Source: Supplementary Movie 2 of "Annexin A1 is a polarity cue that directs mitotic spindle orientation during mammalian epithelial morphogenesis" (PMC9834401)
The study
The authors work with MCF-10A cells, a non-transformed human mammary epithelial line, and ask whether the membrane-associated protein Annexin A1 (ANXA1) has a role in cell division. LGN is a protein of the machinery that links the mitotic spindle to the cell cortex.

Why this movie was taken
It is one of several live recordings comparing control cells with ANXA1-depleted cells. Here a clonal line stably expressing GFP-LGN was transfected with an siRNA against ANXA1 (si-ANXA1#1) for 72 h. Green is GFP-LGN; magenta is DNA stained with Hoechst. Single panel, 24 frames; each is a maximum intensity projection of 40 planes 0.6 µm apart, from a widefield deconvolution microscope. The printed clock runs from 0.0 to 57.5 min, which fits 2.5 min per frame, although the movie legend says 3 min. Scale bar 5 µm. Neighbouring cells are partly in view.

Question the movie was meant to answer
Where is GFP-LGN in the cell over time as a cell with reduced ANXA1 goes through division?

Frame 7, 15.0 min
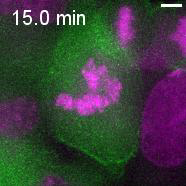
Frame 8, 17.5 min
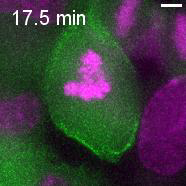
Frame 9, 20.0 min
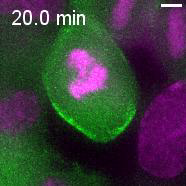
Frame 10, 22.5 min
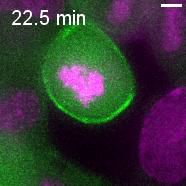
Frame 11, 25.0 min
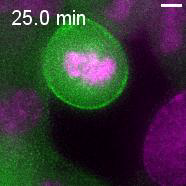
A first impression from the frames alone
LGN loads on the fast-retracting margin and fades as retraction ends. Seen: GFP-LGN first lines the lower margin at 15 min, peaks at 20-22.5 min while that margin draws in by many micrometres, and becomes weak by 25-27.5 min as the outline turns circular. The upper margin moves less and carries much less LGN. Inference: retraction may concentrate membrane-bound LGN, through membrane compression, local Gαi density or adhesion release, so the one-sidedness may reflect rounding geometry as much as ANXA1 loss. It competes with the proximity idea in the summary, because chromosomes approach this cortex over the same interval. The later bright band on the lower daughter at 47.5 min, on an advancing edge, argues against retraction as a general rule.

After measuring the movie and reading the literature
LGN briefly lines one cell's retracting edge
In one ANXA1-depleted cell rounding up for division, the spindle protein LGN lit up the edge being pulled in and left it before the pulling stopped; LGN on retracting edges was already published in HeLa cells, and the link did not pass the same test in three other cells.

Two things limit this finding from the start. The tests that would give a cause (a membrane marker, Gai, full z-stacks, a control with equally uneven rounding) are not available, and the test that could be run passes in 1 of 4 cells.

LGN helps tie the mitotic spindle to the cell edge. In this ANXA1-depleted MCF-10A cell one side is pulled in by about 12 um during rounding, and LGN appears on that side. Lower-margin enrichment is 1.12 at 15 min, 1.39 at 20, 1.32 at 22.5, then 1.00 and 0.88; the upper margin stays near 1.0-1.1. In frames 8-10 enrichment follows inward movement after removing chromosome distance (0.43, p 0.01), carried by frames 9 and 10; frame 8 alone fails. Clipping and bleaching do not explain the fall.

"Fades as retraction ends" is wrong for this cell. The rim goes during the fastest step, and the margin then moves 1.2-2.0 um per frame without it. Over frames 8-16 retraction has no relation to LGN (-0.01). The chromosomes come within about 5 um at 22.5 min and the rim goes one frame later, but the link to DNA distance in this movie is not significant (0.46, p 0.12). The edge also blurs from 27.5 min, so later absence partly reflects tilt or focus.

In the other cells the retraction link fails: Movie 4 late 0.62, p 0.06; control Movie 1 0.08; Movie 3 0.07. DNA distance passes in Movies 4 and 1. Control LGN stays on poles that hardly move, and a daughter's advancing edge carries it here. Retraction is neither necessary nor sufficient in the cells examined.

The paper reports LGN opposite off-centre chromosomes without depletion and no returned passage discusses retraction. Fig. 2a shows this cell mirrored and rotated. Its 9 min panel has LGN on both margins; its scoring crescent maps, approximately, to a nearly static side. So rounding geometry as an explanation of the published unilateral class is weakened for this cell, and untested for the class.

The nearest paper, Matsumura 2016, already showed GFP-LGN on rapidly retracting HeLa edges, correlated with velocity, with a neutral membrane marker correlating poorly. Dimitracopoulos 2020 showed LGN lost within about 4 um of DNA. What remains is one cell in which the rim is lost in mid-retraction, with focus not excluded. My account, distance- and retraction-linked loading then clearance plus tilt, is inference at about 45%. The first half of the observation is real and ordinary.

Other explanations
(a) Retraction alone: about 10%. For: f9-10; Movie 4 f18-20 0.62, p 0.06; Movie 3 f9 retracting 1.81 v still 0.97. Against: rim lost in mid-retraction; f14-16 reversed; Movie 3 f10 goes the other way (1.70 v 2.07); Movie 1 retracting v still 1.42 v 1.28, 1.60 v 1.36, 1.81 v 1.32 favours it but fails the shift test; lower daughter's arc is on an advancing edge (7.9 to 13.3 um, f19-21); HeLa work found speed itself is not the cue and a neutral membrane marker correlates poorly.
(b) DNA distance alone: about 20%. For: passes in Movies 1 and 4. Against: does not explain f8-10 here, and not significant in this movie.
(c) Tilt/focus alone explains the loss: about 20% alone, about 60% as a contributor from f12. For: blur, en-face plate, one daughter blurred at f18. Against: first drop at f11 with edge width unchanged (0.71 um).
(d) Bleaching or display scaling: under 5%.
(e) ANXA1 loss as cause of the one-sidedness: cannot be tested here. Fig. 1f and Supp. Fig. 2d show LGN biased away from off-centre DNA without depletion.

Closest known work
Nearest: PMC4910015 (opened), Matsumura 2016, HeLa: GFP-LGN and Gai1 are recruited to rapidly retracting edges during mitotic rounding, after caveolin-1; retraction velocity correlates with GFP-LGN; Myr-GFP correlates poorly. Same: place, timing, reporter. Left as new: one epithelial, ANXA1-depleted cell, and loss of the rim while retraction continues (not in the part I read; confounded by focus).
PMC7521479 (opened), Dimitracopoulos 2020: GFP-LGN is lost from cortex within about 4 um of DNA and re-accumulates far away; inhibition range 4.5 um, 1.2 um with importazole. Same: loss as DNA approaches. Differs: flat monopolar HeLa.
PMC9834401 (opened): source paper. PMC10729819 (not opened, abstract): mammary cell density, membrane, spindle.

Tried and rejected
Bleaching, saturation, repeated frames. Retraction as a rule for the whole movie (rho -0.01, p 0.53). My first draft counted loading in 3 of 3 other movies; the shift test in a check does not support that as a retraction link, so it is now by eye only. My first draft also leaned on DNA distance 0.46 in f8-16; it is p 0.12, so that weight was cut. Fixed-ray ridges in Movies 1 and 3 jump or hit limits on some rays; only Movie 1 polar rays and the main lower-daughter ray are used. All contours were hand-seeded then snapped; in Movies 1 and 3 bright neighbours bias the ratio on one side, some were excluded, and Movie 3's f8 outline is poor. Movie 4 has an uncertain top edge and partly segmented DNA in f8-13. Windows were chosen after viewing and p values are not corrected for the many tests.

